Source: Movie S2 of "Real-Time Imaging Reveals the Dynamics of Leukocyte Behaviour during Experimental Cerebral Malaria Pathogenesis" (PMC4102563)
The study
The authors use 2-photon microscopy through an open-skull cranial window to film leukocytes in the superficial (pial) brain vessels of living, anaesthetised mice infected with Plasmodium berghei ANKA, a model of cerebral malaria, and test what T cells and monocytes do in the disease.

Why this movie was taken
It is one of a set of example recordings used to grade how leukocytes behave in brain vessels of uninfected and infected mice. This one is from an infected MacGreen mouse; the caption does not give the disease stage. Green: GFP in myeloid cells, in the circulation mainly monocytes and granulocytes; GFP-positive perivascular myeloid cells also lie outside the vessels. Red: vessel contents, labelled with injected TRITC-dextran. Blue: second harmonic signal from extracellular matrix fibres. Single x-y plane, one panel. Scale bar 100 µm. The printed clock reads 0 s in the first frame and 12 s in the last usable one; the methods state 1 frame per second, which does not obviously fit the number of frames.

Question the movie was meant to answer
How do GFP-positive cells inside the vessel move, and do they interact with the vessel wall, and how many?

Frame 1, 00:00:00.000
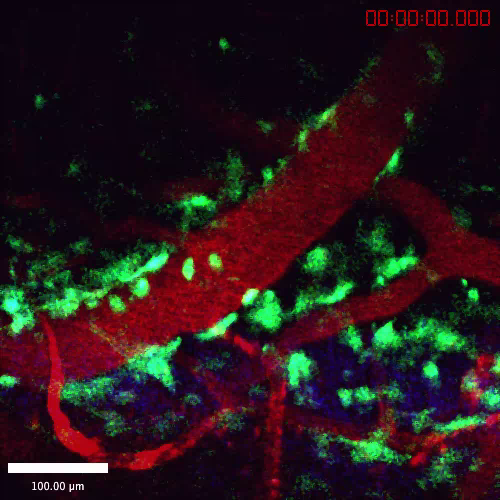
The system is a pial vessel on the brain surface, where endothelium separates flowing blood from a perivascular space with resident macrophages. Its width, roughly 80-90 µm, its joining branches and the leukocytes at its wall suggest a venule, though one frame cannot show flow direction. In venules generally, most leukocytes pass with the blood; inflamed endothelium displays selectins and integrin ligands that let some tether, roll, arrest and crawl. In *P. berghei* ANKA infection, endothelial activation can increase this recruitment, and the movie tests how many myeloid cells do so, and how.

TRITC-dextran fills the main lumen and its branches, with no obvious plume into the tissue, so the vessel appears open and not grossly leaking here. About five compact, oval GFP-positive cells, some 10-20 µm long, lie over the lumen near one wall, and another sits at the opposite margin. They are probably monocytes or granulocytes, which GFP alone cannot distinguish. Their crisp outlines suggest slow or arrested cells, since freely flowing ones would probably smear during scanning. The larger, spread or branched GFP-positive cells along the outer wall and among the matrix fibres are probably perivascular or meningeal macrophages. Adhesion, rolling and crawling can be separated only by following displacement; in a single plane, a cell overlying the lumen could also lie on the vessel's outer surface.

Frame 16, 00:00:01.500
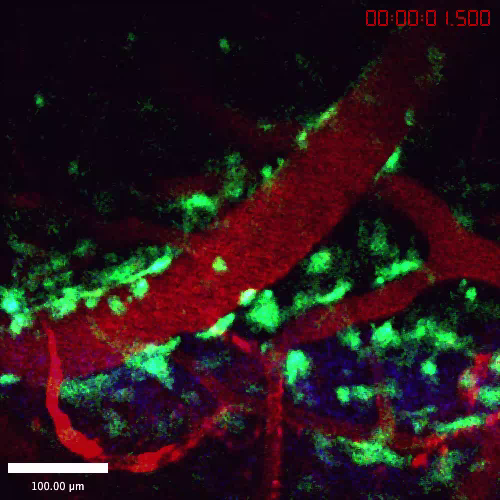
The endothelium now catches passing myeloid cells as well as holding others: two roll along the vessel wall. Of the two oval GFP-positive cells lying side by side over the lumen, one steps past its stationary neighbour by about 18 and then 10 µm, and is gone from there by 0.3 s. A second enters at 0.1 s near the opposite end of this stretch and advances in every frame to 0.6 s, by about 6-23 µm each time, toward the row of side-wall cells. A rounded cell on the same route then takes longer steps of roughly 72, 45 and 98 µm, passing the isolated stationary cell; it is probably the same cell after its bonds gave way, though a new one is possible. Whole outlines, uneven steps and one shared direction fit rolling, in which selectin bonds form and break under shear. Both show that blood runs from the stretch beside the side-wall cells toward the side branch.

The slow steps average about 15 µm per frame, which is 150 µm/s by the printed clock but 15 µm/s at one frame per second. Rolling in inflamed brain vessels reaches about 20-50 µm/s [PMC3539661], so the slower timescale fits. The stationary cell, probably held by integrins, and the side-wall cells keep their places, as do the presumed macrophages outside, whose small shared shifts are tissue motion.

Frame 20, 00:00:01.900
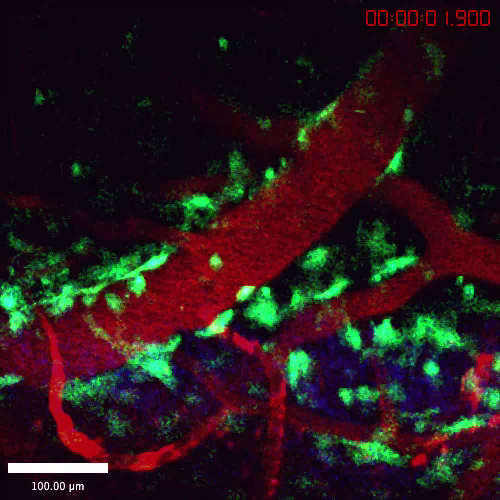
The myeloid cells held at the vessel wall keep their grip through this interval, so the change is small. The oval GFP-positive cell over the lumen remains at its site, and the row of cells near the adjoining wall keeps its spacing. Their shifts of a few µm are largely shared with the presumed macrophages outside, so they are tissue motion, probably from breathing or pulse, and not crawling. This persistence fits firm adhesion, probably integrin-mediated, although an interval this short cannot exclude slow crawling.

Meanwhile, blood probably carries another GFP-positive cell past them: one flat streak, about 10 µm long and only a few lines thick, appears in the lumen downstream at the end. A fast cell is caught by only a few scan lines, whereas attached and rolling cells are drawn whole. No cell steps along the wall now, so the rolling seen before comes as separate events and not as a steady stream.

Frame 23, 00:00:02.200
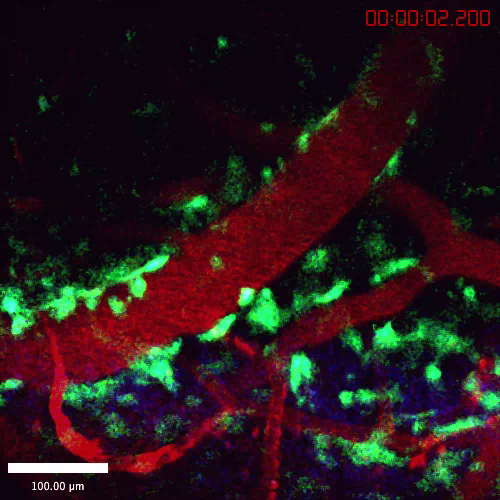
The myeloid cells attached to the vessel wall still hold their sites, and this interval mainly shows how they are arranged in depth. In the last step the tissue seems to move along the imaging axis, probably with breathing or pulse: the matrix fibres fade together with the narrow superficial vessels, while the main lumen fills in more evenly, as if the plane had cut deeper. Three oval GFP-positive cells along one side wall become clearer without changing their spacing, and they project into the dextran-filled lumen, which supports adhesion inside the vessel.

The isolated oval cell over the lumen dims in place, as does a thin, arched GFP-positive structure near the opposite margin, so both probably lie nearer the vessel roof. My earlier reading of that oval cell as integrin-held is therefore less secure, since it could sit on the outer surface. The flat streak vanishes by the next frame, as expected of a cell carried by the blood, and no rolling can be followed.

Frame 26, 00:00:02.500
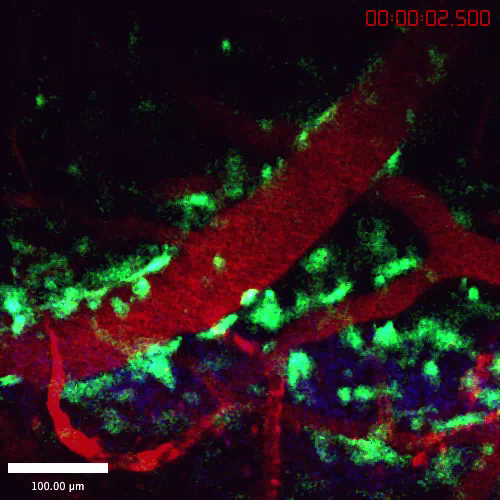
The attached myeloid cells stay where they were, with no visible rolling or detachment, while the tissue seems to swing back along the imaging axis, probably with breathing or pulse. The matrix fibres brighten slightly, and the isolated oval GFP-positive cell and the thin arched structure near the opposite margin become clearer as the three oval cells along the side wall blur. This opposite response supports placing the first two near the vessel roof and the three cells deeper, at the side wall; it does not settle whether the isolated cell lies inside or outside the endothelium.

The oval cells shift about 3-4 µm along with a neighbouring presumed macrophage outside the vessel, so they have not moved relative to the wall. Steady rolling at typical venular speeds should show over 3 s, at one frame per second, but slow rolling could be missed in the printed 0.3 s. Crawling, usually only micrometres per minute, would be invisible on either clock, so arrested and crawling cells remain indistinguishable.

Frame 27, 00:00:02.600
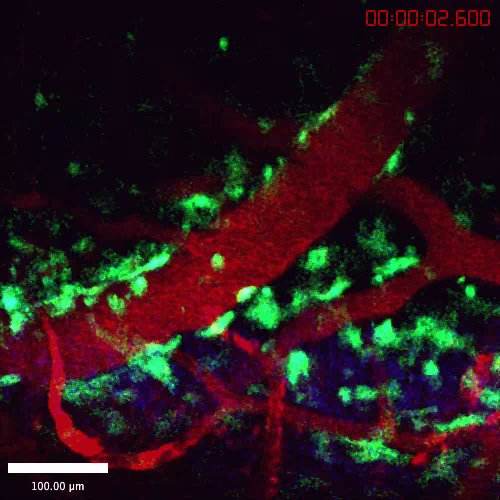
The attached myeloid cells keep their hold on the vessel wall, with no visible rolling, detachment or new arrival. The two elongated GFP-positive cells on the wall beside the large presumed macrophage shift only a few µm, much as the macrophage does, so tissue motion explains most of it. Their overlap with TRITC-dextran at the lumen edge would fit leukocytes flattened against the endothelium under flow, but cells just outside the wall could look the same through optical blur.

The isolated oval cell and the oval cells along the opposite side wall are now all distinct at once, while the thin arched structure fades slightly. This weakens my earlier claim that the isolated cell lies at a clearly different depth from the side-wall cells.

Narrow vessels beside the main one come into view as a connected, dextran-filled network. They were probably just outside the focal plane before, so this is not new perfusion, and dextran filling alone does not prove they are flowing.

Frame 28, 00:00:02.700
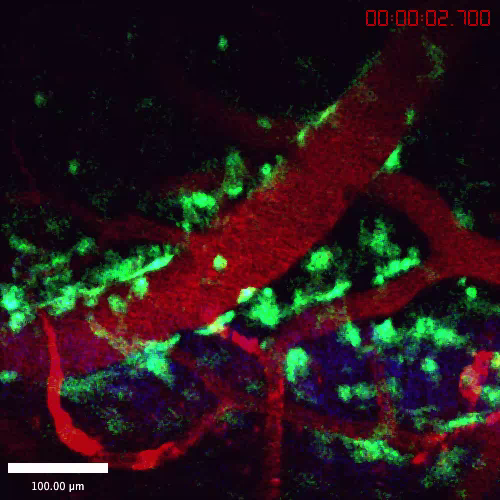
The myeloid cells at the vessel wall again keep their places, with no detachment, rolling or new arrival. The isolated oval GFP-positive cell shifts by about 3 µm, little more than its neighbours and the presumed macrophages outside, so tissue motion is enough to explain it.

The tissue probably moves slightly along the imaging axis, bringing the more superficial layer into focus: matrix signal now overlaps parts of the main lumen and the side branch, as expected if fibres of the meninges or vessel coat cover the vessel roof. The isolated cell becomes rounder and brighter while the side-wall oval cells soften a little, which gives modest support back to its position near the roof, though still not to which side of the endothelium it occupies.

The thin arched structure appears continuous with a large GFP-positive cell at the vessel margin. It may be that cell's process draped over the vessel, as perivascular macrophages can do, and so should not be counted as an adherent leukocyte.

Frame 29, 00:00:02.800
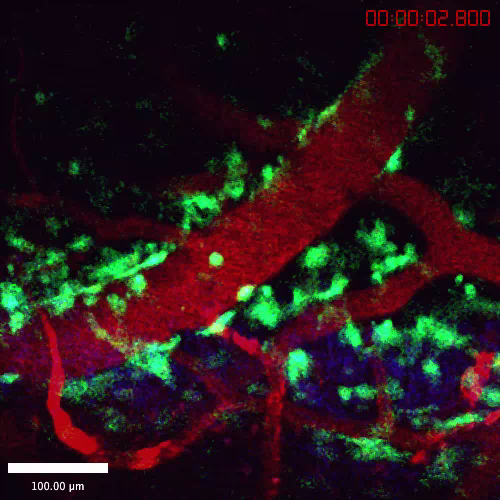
The myeloid cells at the vessel wall keep their attachments, with no detachment, rolling or new arrival. The isolated oval GFP-positive cell moves about 5 µm, its largest recent step, but a rounded, presumed macrophage outside the opposite wall moves about as far in the same direction, so the cell has probably been carried with the tissue. Cells farther along the vessel barely shift, as expected if a pulse or breath displaced the tissue during only part of the line-by-line scan. The cell's rounded outline shows no sign of the flattening common in firmly spread leukocytes, though that alone does not exclude adhesion.

In the meninges beside the main vessel, a rounded GFP-positive cell overlaps a narrow, brightly dextran-filled segment and also stays put. It could be a leukocyte held in a small vessel or a perivascular macrophage lying over it. Since dextran fills the segment on both sides of the cell, the overlap does not demonstrate blockage.

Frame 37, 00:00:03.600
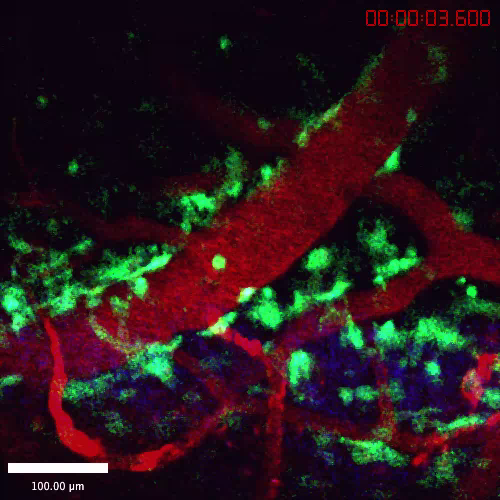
Blood races through a narrow vessel beside the main one while the myeloid cells at the wall remain attached. At 3.0 s a thin GFP-positive streak about 130 µm long follows this dextran-filled vessel for one frame, probably a leukocyte carried along nearly in step with the scan. That implies roughly 3 mm/s at one frame per second, but about ten times more by the printed clock, which is implausibly fast; the slower timescale is therefore likelier. It also shows that this vessel is perfused, which dextran filling alone could not.

The isolated oval GFP-positive cell moves about 4 µm, but the presumed macrophages outside the opposite wall and even a distant cell in the tissue move almost equally, so it has been carried with the brain. Its own displacement is probably under 2 µm, too little for ordinary rolling on either clock. Adhesion is often defined as about 30 s without movement [PMC3539661], which this interval cannot meet, and a cell outside the endothelium would stay put too.

The thin arched structure is now clearer and joins the large GFP-positive cell at the margin. This supports reading it as a macrophage process draped over the vessel, brought into focus by a slight depth shift rather than newly extended.

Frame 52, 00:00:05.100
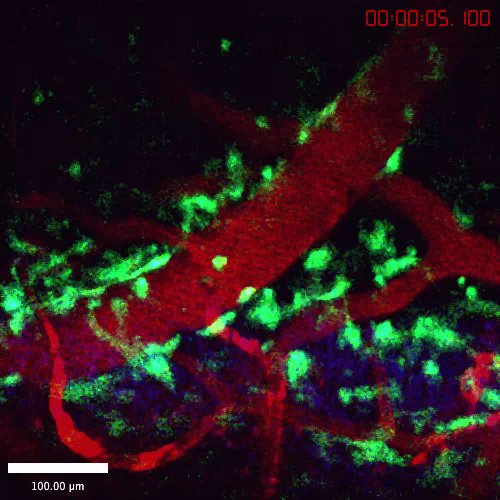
More myeloid cells slip along near the endothelium while those at the wall hold on. At 4.7 s a flattened GFP-positive body, about 20 µm long and 10 µm thick, lies beside the side wall on the route the earlier rolling cells took, and at 4.8 s a smaller one lies about 54 µm farther along it. This could be one cell rolling fast or two passing near the wall. At 5.0 s an oval body some 15-20 µm long overlies the lumen next to the marginal macrophage, and it is gone by 5.1 s. Its full outline suggests slow, near-wall movement or a brief tether, but one position does not prove rolling.

The isolated oval cell shifts only about 1 µm, no more than its surroundings. Some 20 µm upstream of it, a faint GFP-positive patch with slightly less dextran persists through most frames, so it is probably a dim or out-of-focus cell staying there, not one passing.

The presumed macrophage at the opposite margin now seems to bear a forked process over the lumen, with branches running toward two of the three side-wall oval bodies. I had read all three as adherent leukocytes; those two may instead be branch endings or cells overlapping them. The third shows no such link and remains the better candidate for an adherent leukocyte.

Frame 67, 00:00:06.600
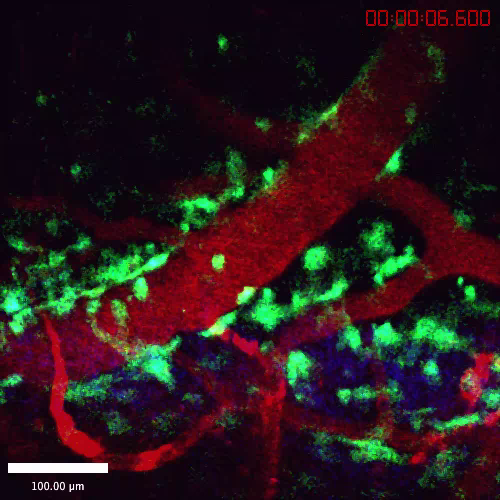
The myeloid cells at the wall keep their grip, while blood keeps carrying others past. The isolated oval GFP-positive cell shifts about 2 µm, matched by a presumed macrophage outside the opposite wall, so again the tissue carried it. The faint GFP-positive patch just upstream of it stays in the same place through the interval, which supports a dim, stationary cell or process rather than a passing cell. A thin, flat GFP streak appears for one frame in the lumen near the two elongated wall cells, as expected of a fast cell crossing a few scan lines.

Along the side wall, two oval bodies now look more continuous with the forked process of the marginal macrophage, one drawn out along its branch and lying some 2-3 µm closer to the macrophage than before. This could make them branch endings, or cells creeping over the branch; the shift is still too small to decide. The third, unconnected cell remains the better adherent leukocyte candidate.

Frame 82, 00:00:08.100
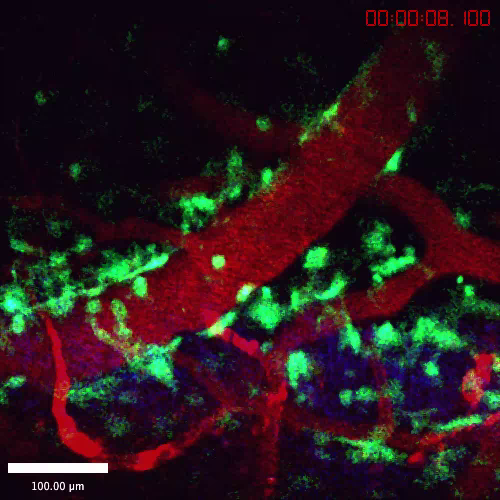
The attached myeloid cells stay put again, with no rolling that can be followed, no detachment and no lasting arrival. The isolated oval GFP-positive cell has essentially no net displacement, while presumed macrophages nearby shift 1-2 µm. If the true rate is one frame per second, it has now held its site for over 80 s, which meets a 30 s adhesion criterion [PMC3539661] provided it is inside the vessel; the printed 8 s would not.

Blood still delivers other cells. At 7.1 s a rounded GFP-positive body, about 20 µm long, appears for one frame in a dextran-filled vessel at the edge of the imaged tissue, so this vessel probably carries leukocytes too. At 8.1 s another body, roughly 15 µm long, overlies one branch of the marginal macrophage's forked process and was absent just before. It is probably a cell near the wall, and it makes that branch look thicker and more continuous, so the sharper fork does not strengthen reading its two ends as branch endings.

A presumed macrophage beside the side branch seems to reach a thin process over it that sharpens and softens broadly in step with a narrow vessel nearby. This fits tissue moving in and out of focus, not a process extending.

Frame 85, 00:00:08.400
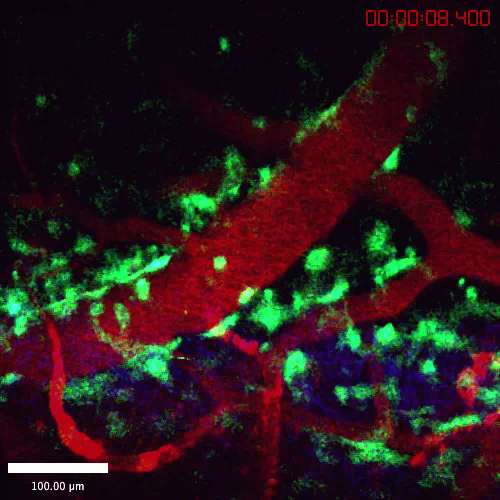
The myeloid cells at the wall keep their hold, with no rolling, detachment or arrival, and what moves is the brain. The isolated oval GFP-positive cell shifts only 1-2 µm and the side-wall cells about 3-5 µm, but presumed macrophages scanned at the same levels shift the same way. Cells at levels scanned between and after these go the opposite way, so the tissue probably swings back and forth within one frame. About two swings per frame would be near 20 Hz by the printed clock, faster than a mouse normally breathes or its heart beats, but about 2 Hz at one frame per second, plausible for breathing under anaesthesia. This again favours the slower timescale, and with it the longer adhesion time.

A one-frame, flat GFP streak lies beside the marginal macrophage, outside the main lumen. It may be a cell passing through a narrow vessel there or scan noise; such a streak outside the lumen is a caution against counting every streak as a leukocyte.

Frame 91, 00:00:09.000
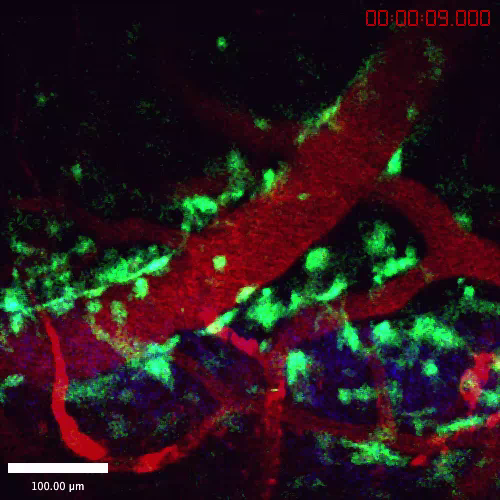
Blood is carrying more GFP-positive cells through the vessel while the attached ones hold on. At 8.5 s two flat GFP streaks appear together in the main lumen, separated across the vessel and not along it, so they are probably two cells and not one caught twice. Both are gone in the next frame. At 9.0 s another flattened body, about 10 µm long and half as thick, appears in the lumen in a place that was empty just before. None can be followed stepping along the wall, which fits free flow better than rolling.

A short GFP streak also crosses a narrow dextran-filled vessel at the end. If it is a cell, that vessel is probably perfused, which dextran filling alone could not show. Repeated appearances within vessels make noise less likely than I suggested last time, though they do not exclude it.

The isolated oval cell has almost no net displacement, so it remains an adhesion candidate.

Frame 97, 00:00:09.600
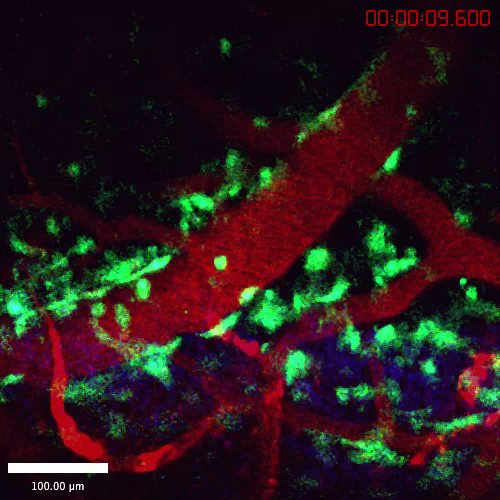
The attached myeloid cells keep their grip while blood clears the transient ones. Both the flattened GFP-positive body in the main lumen and the streak in the narrow vessel are gone by 9.1 s, which supports free passage over arrest. At 9.4 s a different shape appears for one frame: a thin GFP-positive body drawn out along the wall. This could be a slower, near-wall cell stretched by its own movement during the scan, or the edge of a wall cell briefly in focus; with no next position, it cannot be called rolling.

The isolated oval cell has almost no net displacement. The side-wall bodies shift about 2-6 µm, but so does a neighbouring presumed macrophage, so the tissue carried them.

The two bodies at the ends of the forked process now have distinct oval outlines, like the third. I was therefore too firm in excluding them from the adherent count: they could be leukocytes overlying a macrophage process.

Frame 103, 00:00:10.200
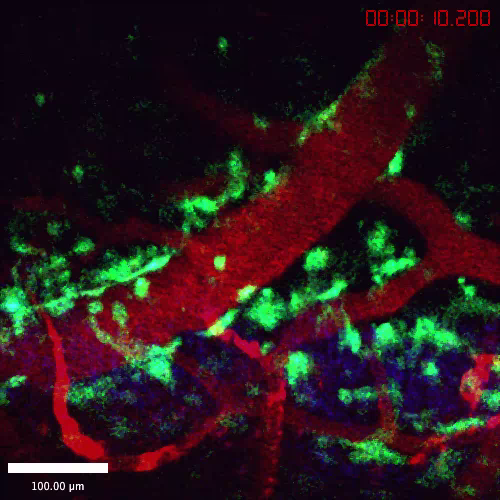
Blood carries at least one more GFP-positive body through the main lumen while the attached cells hold on. At 9.9 s a flat streak, roughly 15-20 µm long and a few µm thick, appears well away from either wall. It is absent in the frames before and after, which supports a freely flowing leukocyte cut by a few scan lines over one rolling on endothelium.

The isolated oval cell has almost no net displacement. The side-wall bodies and the two elongated wall cells shift only 2-4 µm, within the range of earlier tissue motion. The two bodies on the forked process lose their distinct outlines and again merge with it, so whether they are branch endings or overlying leukocytes remains open, and the adherent count with it.

The faint GFP-positive patch just upstream of the isolated cell is still there. Its persistence at one site fits a dim or slightly out-of-focus cell, or a fixed process, rather than passing cells.

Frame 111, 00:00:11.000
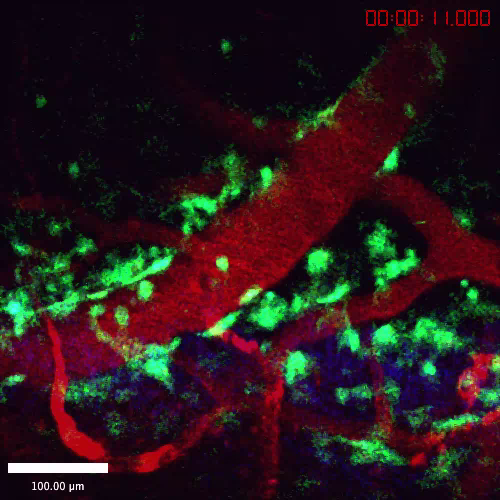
Blood carries two more GFP-positive bodies past while the attached cells hold on. A thin streak crosses the main lumen at 10.9 s and is gone by 11.0 s, when another, about 10 µm long, appears at the inner margin of the side branch. Their brevity fits fast, free passage more than rolling, and nothing shows that they are the same cell. If the second lies inside the wall, the side branch probably carries leukocytes too.

The isolated oval cell shifts about 3 µm and the side-wall bodies 4-5 µm, matched by presumed macrophages nearby. Tissue scanned at a different moment moves the opposite way, again suggesting that the brain swings within a frame.

Beside the persistent faint GFP-positive patch upstream of the isolated cell, TRITC-dextran is now more clearly reduced in a rounded spot. A dim or GFP-negative cell displacing plasma would explain both, perhaps an adherent one, although shadowing by something above the vessel is possible. The two bodies on the forked process regain distinct outlines, leaving their identity unresolved.

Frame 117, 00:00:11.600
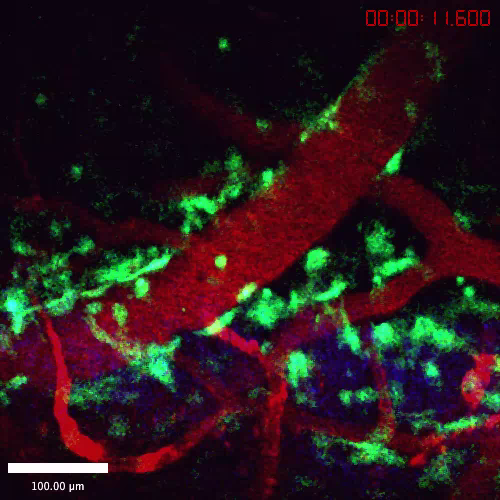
Blood brings several myeloid cells through in quick succession while the attached cells hold on. Flat GFP-positive bodies appear in the main lumen at 11.1, 11.2 and 11.3 s, the last two near the isolated oval cell and only about 12 µm apart. At one frame per second that spacing would suit rolling, but a cell so slow should be drawn whole, as the earlier rolling cells were, so they are more likely separate, fast cells.

At 11.3 s another streak lies in the side branch, close to where one appeared at 11.0 s, and one lies in a narrow dextran-filled vessel, so these vessels probably carry leukocytes too. The side-branch streaks slant the opposite way from most fast ones in the main lumen, as expected if this branch drains toward the main vessel; that modestly supports a venule.

At 11.4 s a rounder body, roughly 10-15 µm across, lies close to the wall and is gone by 11.5 s. Its fuller outline suggests slower, near-wall flow, or perhaps a brief tether; with no second position it is not proven rolling.

The isolated cell shifts 2-3 µm and the wall cells 3-5 µm, again with the tissue. The patch upstream of it keeps both its faint GFP and its reduced dextran, so a dim, out-of-focus GFP-positive cell is likelier than a GFP-negative one.

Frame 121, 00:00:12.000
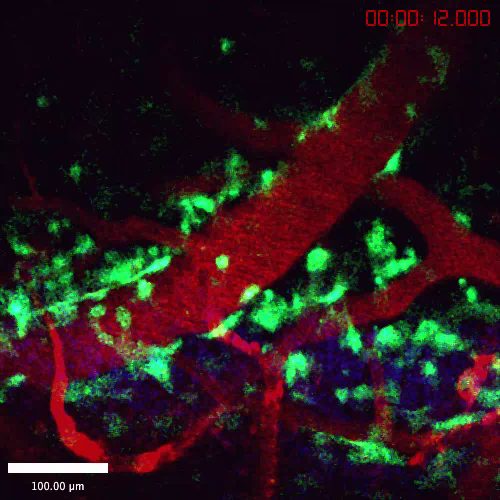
The myeloid cells at the vessel wall end as they began, most of them holding their places while blood carries a few others past. The isolated oval GFP-positive cell shifts about 1 µm; the side-wall bodies and elongated wall cells shift 3-6 µm, while meningeal cells imaged at another scan level move the opposite way, so the brain's swing explains it. A small body about 7-8 µm across appears near the opposite wall at 11.9 s, close to where the rounder one lay at 11.4 s, and is gone at 12.0 s, too brief to call a tether.

The two bodies on the forked process now have rounded, dim-centred outlines, separated from a patchier stalk. Across the movie one of them has moved about 10 µm toward the marginal macrophage relative to the wall, mostly after the focus had settled. This favours cells over branch endings: at one frame per second it is 5-7 µm/min, near the roughly 9-12 µm/min of patrolling monocytes in microvessels [PMC5742122].

Overall, two to four oval cells, plus perhaps the two elongated ones, are adhesion candidates, and two cells rolled within the first second of the clock. The held cells stayed for 12 s by the printed clock, or about two minutes at one frame per second; only the latter supports firm adhesion.

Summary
The system is a pial vessel, probably a venule, where infection-activated endothelium seems to hold some GFP-positive myeloid cells and slow others while blood carries more past. TRITC-dextran fills the lumen without obvious leakage, and spread GFP-positive cells outside are probably perivascular or meningeal macrophages. Two cells roll at the start: one passes its stationary neighbour from 0 to 0.2 s, and another advances 6-23 µm per frame from 0.1 to 0.6 s and probably continues in longer steps to 0.9 s. Both travel the same way, toward the side branch. The isolated oval cell and one side-wall cell stay within about 5 µm of their sites to 12.0 s, and two elongated wall cells also persist. About fifteen to twenty other GFP-positive bodies cross the main lumen, mostly for one frame each. Flat ones fit free flow; rounder ones near the wall, as at 5.0 and 11.4 s, may be slower cells.

Most frame-to-frame shifts are shared with the tissue. One body near the forked macrophage process moves about 10 µm relative to the wall over the movie, most of it after the focus settles at about 3 s, so slow crawling is likelier than a focus effect alone.

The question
The movie answers in part. Inside the vessel, GFP-positive cells flow freely, roll and probably adhere. Rolling is clear for two cells, best seen from 0 to 0.9 s. I count two to four oval adhesion candidates plus perhaps two elongated wall cells; frames at 0, 2.6, 5.1, 9.6 and 12.0 s show their persistence. One candidate probably crawls, best seen by comparing 3.6 with 11.0 s. In the uninfected companion movie, cells mostly pass as flat streaks.

The count is uncertain because a single plane cannot separate luminal from outer-surface cells. The clock matters too. One frame per second gives plausible speeds for the slow rolling steps (about 15 µm/s) and for the streak in a narrow vessel at 3.0 s (about 3 mm/s), whereas the printed clock makes both ten times faster. A protocol for such recordings also samples every second and defines adhesion as 30 s without movement [PMC3539661]. On that scale the persistent cells qualify.

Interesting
First, two rounded, dim-centred bodies lie at the ends of a macrophage's forked process (9.6 and 12.0 s), and one creeps toward the macrophage. They may be leukocytes crawling on endothelium over a perivascular macrophage, or simply branch endings. Confidence is low to moderate. Z-stacks with an endothelial label and separate monocyte and macrophage markers would distinguish these.

Second, adhesion candidates and the rolling route share one stretch of the main vessel, near dense perivascular GFP-positive cells, while the side branch shows only passing cells in its lumen. Macrophage signals might locally activate endothelium, but flow or sampling could explain it. Confidence is low to moderate. Mapping VCAM-1 and ICAM-1, measuring shear and depleting perivascular macrophages would test it.

Third, a faintly GFP-positive patch stays about 20 µm upstream of the isolated oval cell through most of the movie, with dextran reduced beside it, more clearly later (5.1, 11.0 s). It may be another adherent cell slightly out of focus, or shadowing from above. Confidence is low to moderate. Z-stacks with a pan-leukocyte label such as CD45, plus a platelet label, would identify it.

